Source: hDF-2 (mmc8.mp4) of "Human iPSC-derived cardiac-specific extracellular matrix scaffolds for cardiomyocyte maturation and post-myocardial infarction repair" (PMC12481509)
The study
The authors grow aligned sheets of human fibroblasts on micro-grooved PDMS, remove the cells to leave fibrous ECM, and seed cardiomyocytes derived from human induced pluripotent stem cells (hiPSC-CMs) on it. They compare matrix from hiPSC-derived cardiac fibroblasts, primary adult cardiac fibroblasts and dermal fibroblasts (hDF), with collagen-I-coated glass as a further condition.

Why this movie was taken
It is one of four hDF recordings in a set of live videos used to assess contractile function by image-correlation tracking of deformation. By its label, it shows hiPSC-CMs on hDF-ECM, the non-cardiac matrix; the paper states 7 days of culture before filming. Single panel, apparently transmitted light, with no fluorescent marker evident. No clock or scale bar; frame interval and scale of this file are not stated. The paper does not identify the round bodies or dark clumps. What distinguishes hDF-1 to hDF-4 is not stated.

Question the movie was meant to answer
Do the cardiomyocytes on this matrix contract, and if so how strongly, how often and in what direction?

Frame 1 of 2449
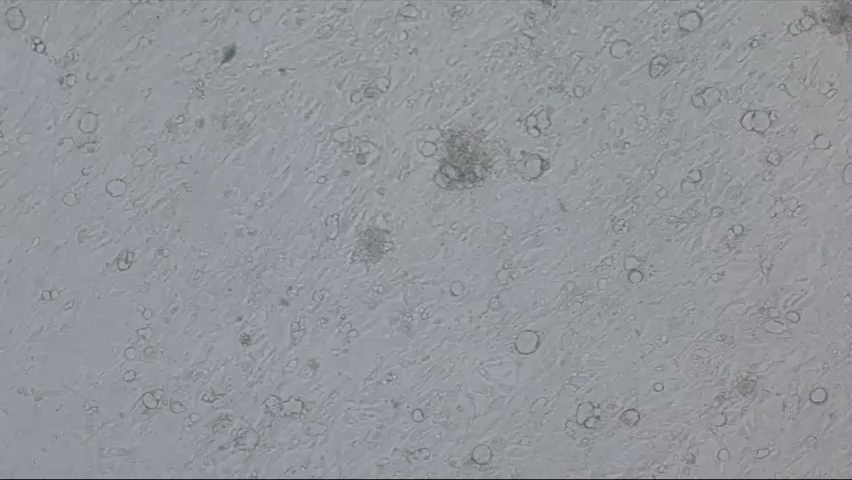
Human iPSC-derived cardiomyocytes are sitting here on a fibrous matrix left behind by dermal fibroblasts, seven days into culture according to the paper. Cardiomyocytes of this kind usually beat without a pacemaker: each action potential opens L-type calcium channels, calcium released from the sarcoplasmic reticulum adds to that influx, and myosin pulls on actin until calcium is pumped away. Gap junctions can spread the excitation between neighbours, while integrins transmit the force to the matrix, whose fibres can orient the sarcomeres and so set the axis of shortening. The experiment asks whether a skin-derived, non-cardiac matrix supports this, by tracking how the layer deforms.

The cells appear to form a nearly continuous, thin layer, and many narrow, elongated profiles share a roughly common diagonal axis, consistent with guidance by aligned matrix, although cell edges and fibres cannot be told apart without labels. A few dense, granular clumps interrupt it, with elongated profiles fanning out from their edges; they are probably multilayered cell aggregates. The many smooth round bodies, single or clustered, may be rounded or dying cells, swollen blebs or vacuoles. One still frame cannot show whether the layer is relaxed, contracting or quiescent.

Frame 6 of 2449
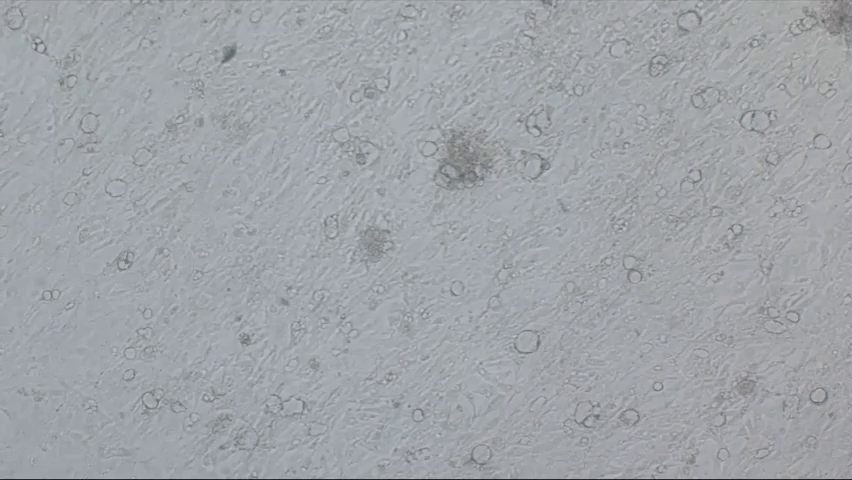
The cardiomyocyte layer contracts between these two frames, so the cells on this dermal matrix do beat. The movement is small, about one-twentieth of a round body's diameter where it is strongest, but it is coordinated. The lobed cluster of round bodies in the sheet far from the aggregates is pulled one way, while the sheet near the opposite corner is pulled almost exactly the other way. Opposing movements within one field mean that the tissue is shortening, not that the dish or the focus is drifting. The overall brightening is camera exposure and does not explain them.

Shortening of this kind follows calcium entry and release, binding to troponin and cross-bridge cycling. The whole displacement develops within five frames. At ordinary video rates that is under two tenths of a second, which fits the upstroke of a twitch. The round bodies have no obvious motor of their own and are probably carried by the cells beneath or around them. Landmarks between the contracting patches hardly move, so a beat is easy to miss there.

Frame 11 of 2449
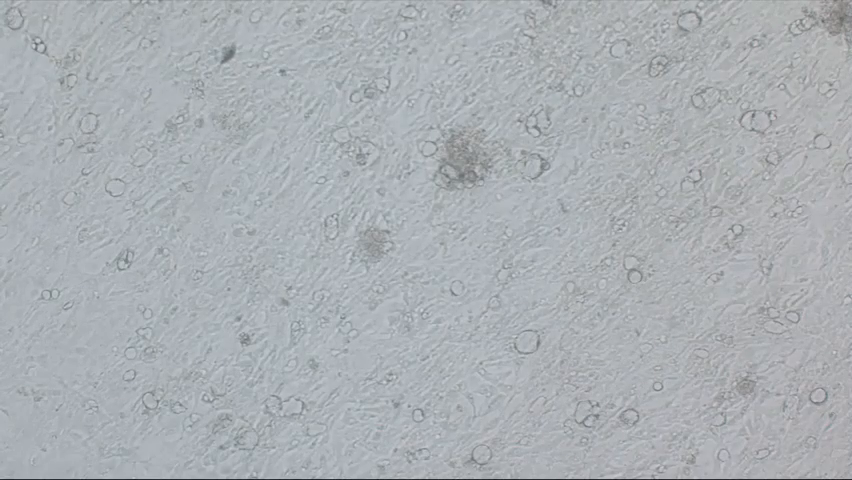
The cardiomyocyte layer is still shortened but has begun to relax, and its regions do so at different times. The smaller aggregate and the granular core of the large one are almost back at their resting positions. The lobed round-body cluster and a band of sheet beyond the smaller aggregate remain fully displaced. Averaged over the field, about seven tenths of the contraction remains.

Relaxation begins when SERCA and the sodium–calcium exchanger lower cytosolic calcium, troponin releases it and cross-bridges detach. An early return of the aggregates could mean faster calcium removal in those cells, but it could also be mechanical: neighbouring patches that stay contracted may pull them back before their own force has gone. These frames report displacement, not calcium or force, so they cannot separate the two. The round bodies keep their outlines as they move, so the beat carries them without visibly deforming them.

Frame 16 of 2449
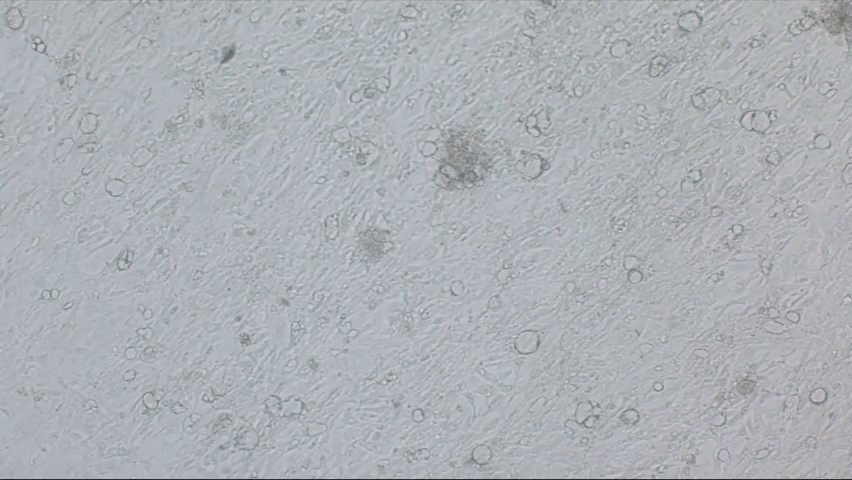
The cardiomyocyte layer continues to relax, and about two fifths of the first contraction remains. The sheet on one side of the field has nearly returned to rest and both central aggregates have done so, while the band beyond the smaller aggregate still holds most of its displacement. The lobed round-body cluster is partway back.

This staggered return suggests that calcium removal, myosin detachment or mechanical load differs between patches. In an attached sheet, cells that relax first can be stretched by neighbours that are still pulling, because cell junctions and matrix fibres join them. Part of the movement is therefore passive, and the patch that moves is not necessarily the patch that generates the force. If playback is about 30 frames per second, the twitch has already lasted roughly half a second, an ordinary duration for these immature cells.

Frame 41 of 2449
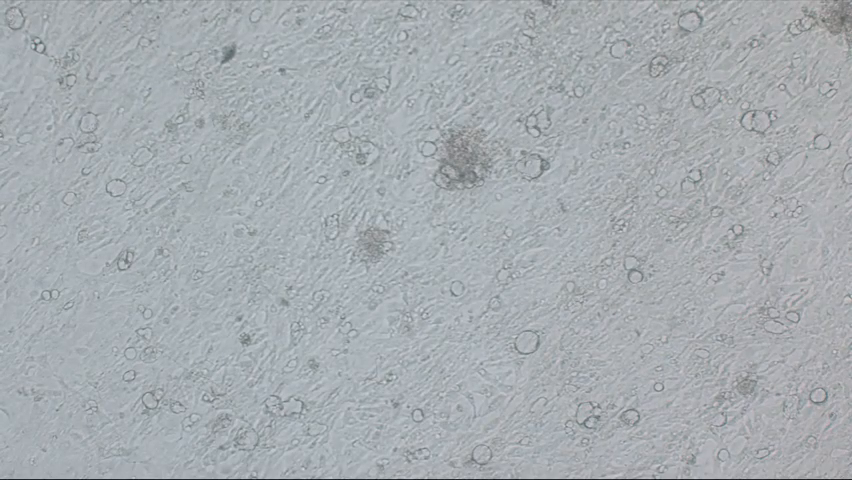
The cardiomyocyte layer finishes its first twitch and then rests. The last patches to let go, the lobed cluster of round bodies and the band beyond the smaller aggregate, return within about the first ten frames. For the remaining fifteen or so frames the aggregates, round bodies and aligned profiles stay at their resting positions.

At about 30 frames per second, if playback is real time, visible shortening lasts roughly seven tenths of a second from start to full return. Single hiPSC-derived cardiomyocytes in another study took about 0.16–0.45 seconds to contract and 0.2–0.6 seconds to relax (PMC3984432), so this fits. Full return to the starting positions indicates that the matrix and the cells recoil elastically on this timescale. In the rest that follows, the sarcoplasmic reticulum probably reloads with calcium while pacemaker currents move the membrane back toward threshold, although nothing here reports voltage or calcium.

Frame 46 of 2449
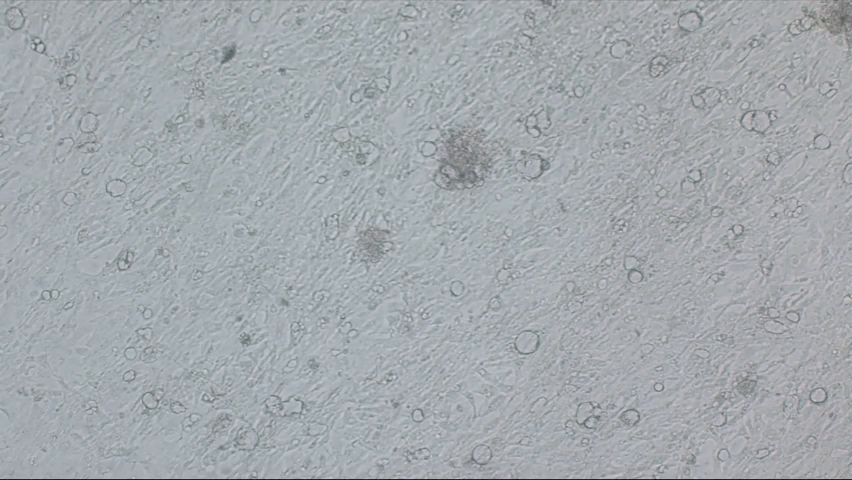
The cardiomyocyte layer is in diastole. The large aggregate, the round bodies along its edge, the smaller aggregate and the elongated profiles between them stay at the positions to which they returned after the first beat.

The pause supports a true resting state: no patch is still shortening, and no local group of cells beats by itself while the rest of the sheet is quiet. Cytosolic calcium is presumably low and few cross-bridges are engaged. These positions are the resting baseline against which the size and direction of a beat can be measured.

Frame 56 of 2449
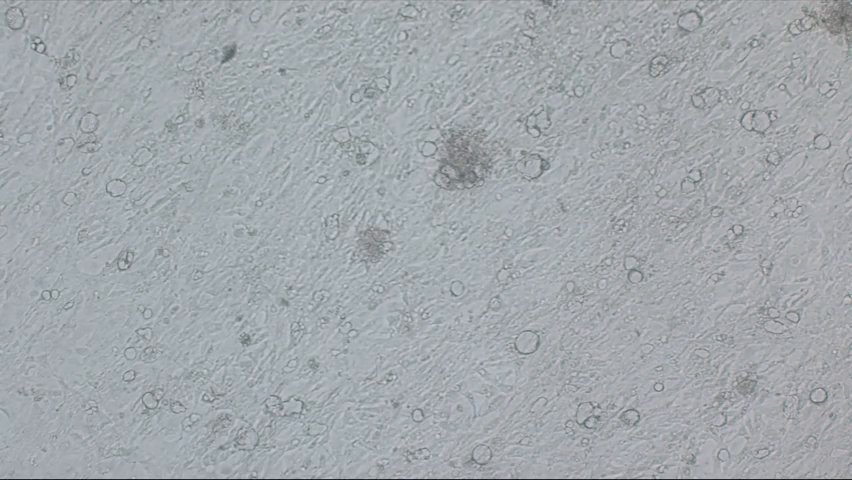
The cardiomyocyte layer remains in diastole through these ten frames. The large aggregate, the round bodies beside it and the aligned profiles keep their resting spacing, with no coordinated movement across the sheet.

If playback is about 30 frames per second, the cells have now rested for roughly one second since their last patches relaxed, longer than the contraction itself. A long diastole is typical of spontaneously beating hiPSC-derived cardiomyocytes. Their membrane probably depolarises slowly through pacemaker current and sodium–calcium exchange until calcium channels open. The uniform rest argues against fibrillation-like activity, in which some patches would be moving at any moment.

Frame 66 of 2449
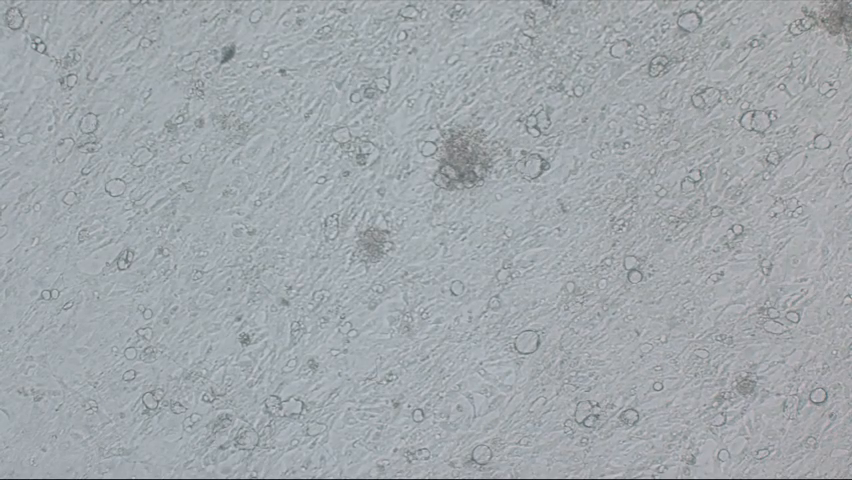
The cardiomyocyte layer beats a second time. Shortening rises soon after the interval begins, and the same patches move in the same opposing directions as before. By the last frame the two central aggregates are already back at rest, with the granular core of the large one drawn slightly past it. The lobed round-body cluster and the band beyond the smaller aggregate are still fully displaced.

The repeated pattern shows that the same cells contract again and that the same regions relax early or late. About 56 frames separate the two upstrokes, roughly 1.9 seconds if playback is real time at 30 frames per second. The slight backward movement of the aggregate fits a passive pull from neighbouring cells that are still contracted. Because nearly the whole sheet starts together, excitation probably spreads through gap junctions faster than these frames can resolve.

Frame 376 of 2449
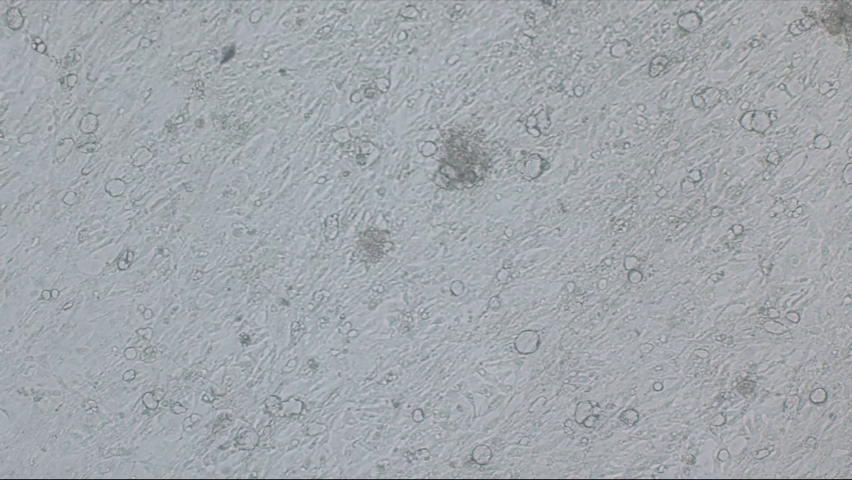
The cardiomyocyte layer beats regularly, completing the second beat and contracting six more times in this interval. Upstrokes come about 51 frames apart on average, roughly 1.7 seconds or 35 beats per minute if playback is real time at 30 frames per second. This lies within the 12–66 beats per minute reported for single, spontaneously beating hiPSC-derived cardiomyocytes (PMC3984432). The interval ends as the sixth of these contractions is partly relaxed.

Between beats the aggregates, round bodies and profiles return to the same resting positions, with no lasting shortening, creep or detachment. Each cycle therefore appears to clear enough calcium to release the cross-bridges, and adhesions to the matrix hold against repeated pulling. A stable, unpaced rhythm suggests that one pacemaker region, or several tightly coupled ones, controls the field. The round bodies keep their outlines, so stable vacuoles or rounded cells fit better than growing blebs.

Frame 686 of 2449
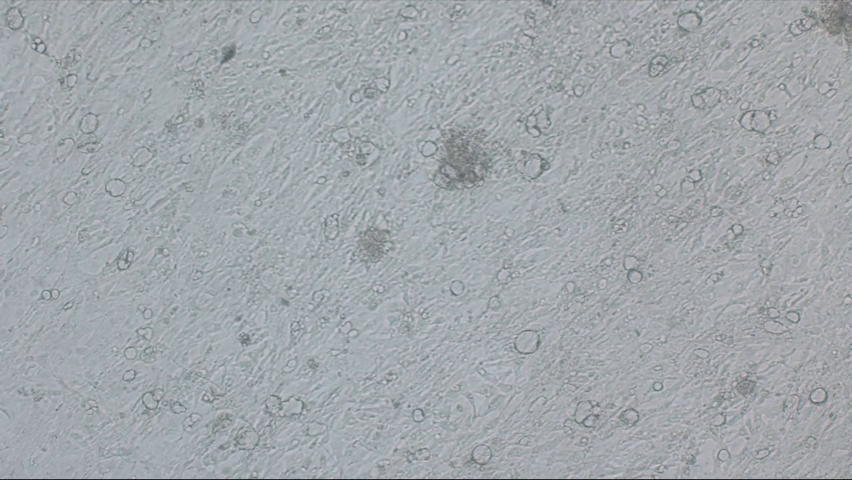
The cardiomyocyte layer keeps its rhythm, with six further contractions at about 51-frame spacing, or ten seconds' worth if playback is real time at 30 frames per second. The interval ends just after a peak: most of the sheet is still shortened, while the granular core of the large aggregate has already returned.

The steady spacing suggests that pacemaking recovers fully after each beat and that no beats are dropped. Regular automaticity in these immature cells is usually attributed to pacemaker current, calcium released from the sarcoplasmic reticulum and inward sodium–calcium exchange current; this movie cannot say which dominates. The return to rest after each beat argues against contracture developing, although steady tension present from the start would not be seen. The round bodies ride with the sheet without swelling or shrinking, which again favours stable vacuoles or rounded cells over active blebs.

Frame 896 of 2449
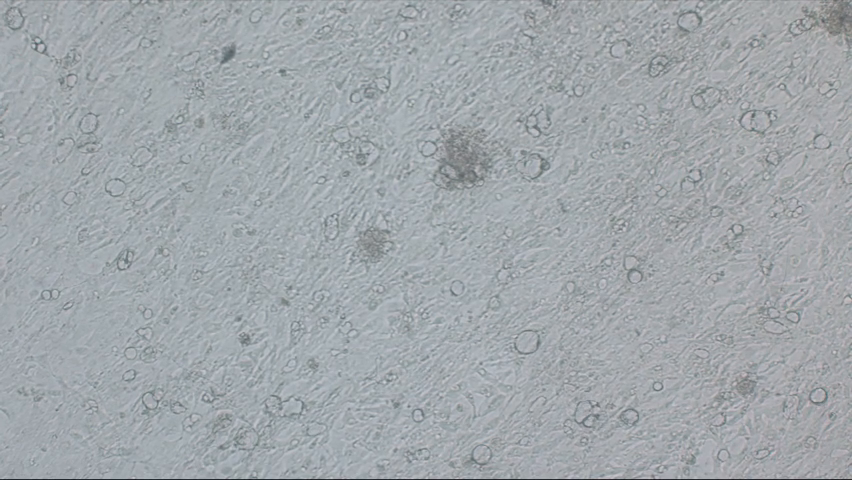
The cardiomyocyte layer contracts four more times, and the interval ends partway through relaxation. Movement is very uneven across the field. The lobed round-body cluster shifts by about one-twentieth of its width, whereas a small round body between the contracting patches moves roughly one-tenth as far and the vesicle-like bodies beside the large aggregate only modestly.

Cells attached through integrins to a thin matrix on a resistant support can develop tension while shortening little, and opposing pulls cancel where patches meet. A nearly still landmark therefore need not lie among resting cells. The small movement may reflect modest force, a stiff support, many non-muscle cells sharing the load, or all three. Displacement alone cannot give force without the stiffness of the matrix and its support.

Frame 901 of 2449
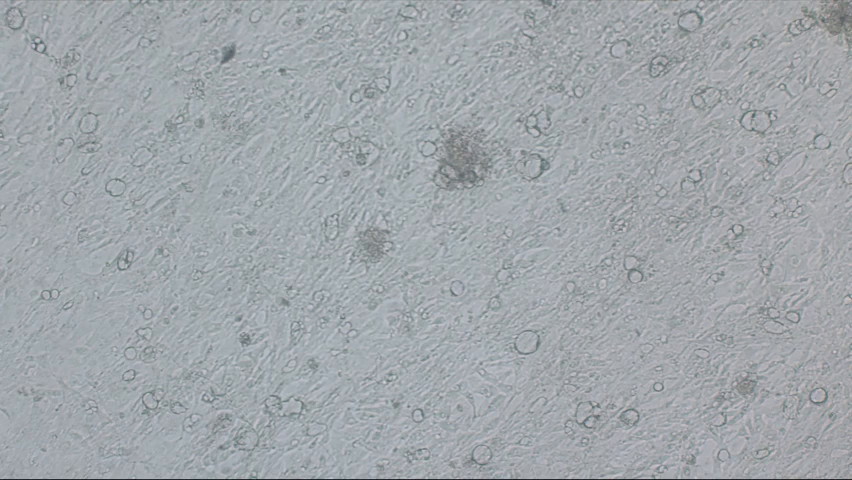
The cardiomyocyte layer relaxes during these five frames, with average displacement falling from about three fifths of its peak to less than a fifth. The sheet on one side is fully back, while the lobed round-body cluster and the band beyond the smaller aggregate are still returning.

If playback is about 30 frames per second, most of the remaining shortening is lost in under two tenths of a second. That speed fits active calcium removal by SERCA and the sodium–calcium exchanger followed by cross-bridge detachment, helped by recoil of stretched matrix and neighbouring cells. The same order of relaxation as in earlier beats suggests a stable regional difference in calcium handling, cell composition or mechanical load, rather than chance variation from beat to beat.

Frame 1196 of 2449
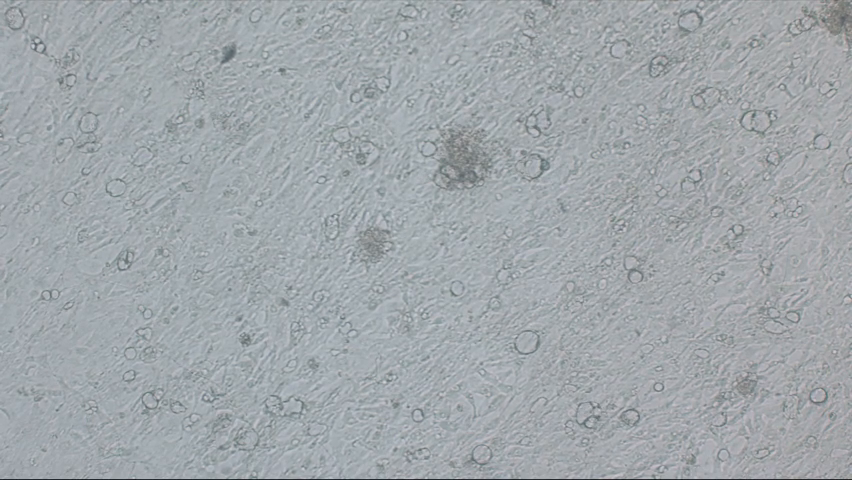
The cardiomyocyte layer beats five more times and is at rest in the last frame. The upstrokes remain about 52 frames apart, and each beat repeats the same pattern of opposing movements before the aggregates, round bodies and aligned profiles return to baseline.

The rhythm has now held for about forty seconds if playback is real time at 30 frames per second, without slowing, pausing or breaking into separate local rhythms. This fits a sheet whose cardiomyocytes are electrically coupled and whose calcium stores refill fully between beats. The round bodies also keep their outlines for that time. Active blebs would probably have swelled or retracted, so stable vacuoles, blisters or rounded cells remain the better guess.

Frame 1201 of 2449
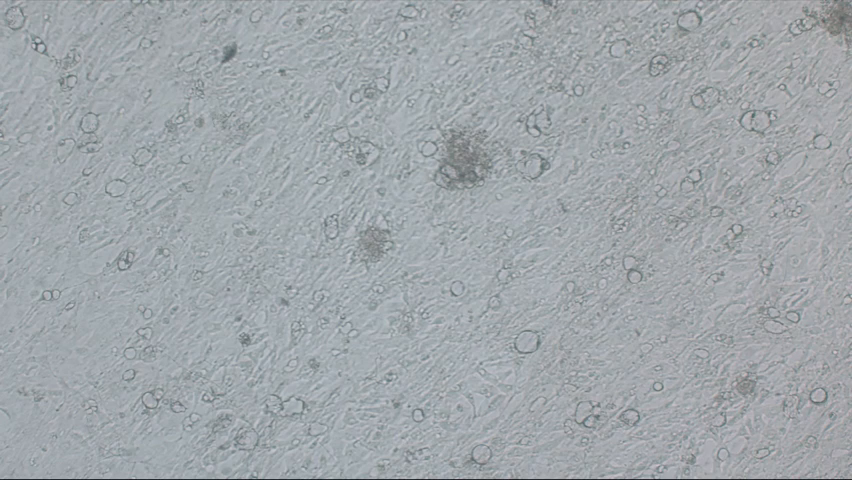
The cardiomyocyte layer passes from rest to nearly full contraction within these five frames. The granular core of the large aggregate shifts toward the vesicle-like body beside it, the lobed round-body cluster is pulled in roughly the opposite direction, and the rest of the sheet moves at the same time. At about 30 frames per second, if playback is real time, shortening develops in under two tenths of a second, as expected when calcium binds troponin and cross-bridges form.

The near-simultaneous start fits rapid electrical spread through gap junctions. In another hiPSC-derived sheet, excitation swept across in one direction while contraction began at several sites (PMC7511828), so the frames here could not locate a pacemaker. The dominant movement lies about 65 degrees from the visible profiles, not along them. The elongated profiles may be fibres or stromal cells rather than the force-producing cardiomyocytes, or opposing patches may pull the sheet sideways.

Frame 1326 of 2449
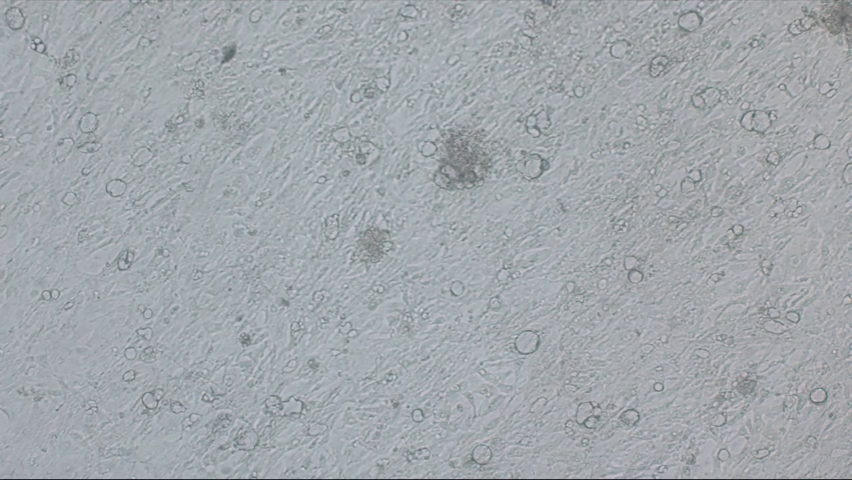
The cardiomyocyte layer relaxes, beats twice more and is again at rest in the last frame, over about four seconds if playback is real time at 30 frames per second. In the thin sheet away from the aggregates, landmarks move out and return with the same beats as the rest of the field.

No region keeps an independent rhythm. The patches differ in direction and in how long they stay contracted, but they share the same beats. Poor gap-junction coupling or broad barriers of non-muscle cells would probably create islands beating at their own rate, so electrical coupling across this field is probably adequate. Mechanical coupling alone could make a quiet patch follow its neighbours, so the movie does not show that every moving region contains excitable cells.

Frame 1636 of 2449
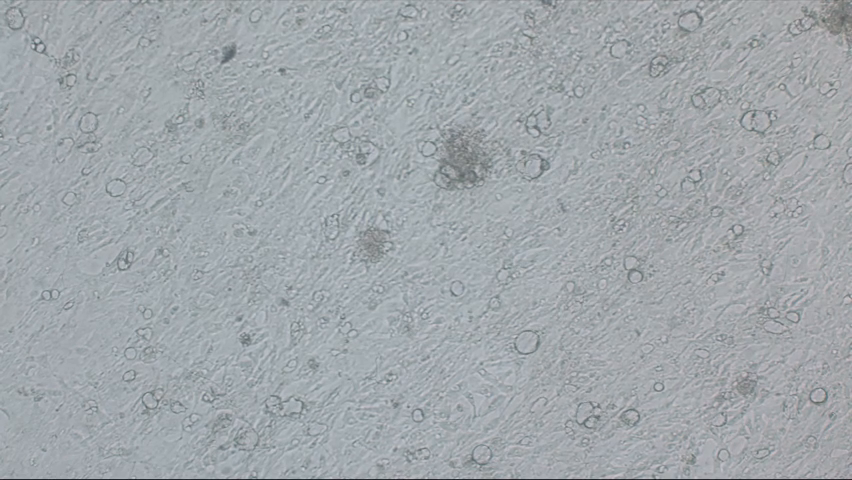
The cardiomyocyte layer contracts six more times and ends at rest. The smaller aggregate shifts slightly with each beat and returns earlier than most of the sheet, so it is not compacting or permanently pulling in its neighbours. The elongated profiles fanning from its edge stay attached through the cycle.

The identity of those elongated cells matters. hiPSC-derived cardiomyocyte preparations can contain stromal cells that spread along aligned matrix without beating, and shape alone cannot distinguish them from cardiomyocytes. Such cells could be carried by contracting neighbours and would add mechanical load, limiting how far the sheet shortens. The aggregate may itself contract or may simply be tugged. Its early return fits either faster relaxation or a pull from surrounding cells that are still shortened.

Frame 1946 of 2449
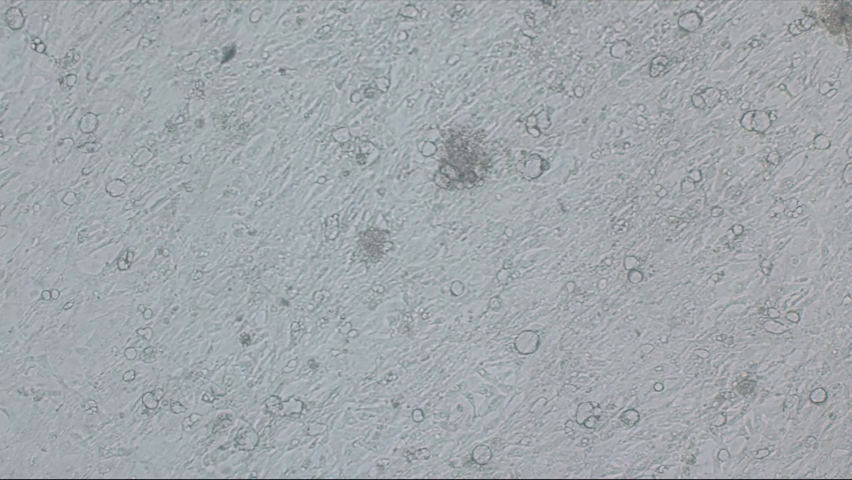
The cardiomyocyte layer beats six more times, with about the same amplitude as before, and is essentially relaxed in the last frame. Upstrokes remain about 52 frames apart, near 35 beats per minute if playback is real time at 30 frames per second.

Unchanged amplitude and spacing over more than a minute suggest that the energy supply and calcium loading of these cells keep pace with the work. They also give no sign of progressive slowing, which cooling outside the incubator would probably cause by weakening pacemaker currents and calcium cycling. A temperature already low and steady from the start cannot be excluded, since it is not stated. The patch of broader, angular profiles in the thin sheet keeps its form from beat to beat; it may be spread non-muscle cells or flattened cardiomyocytes.

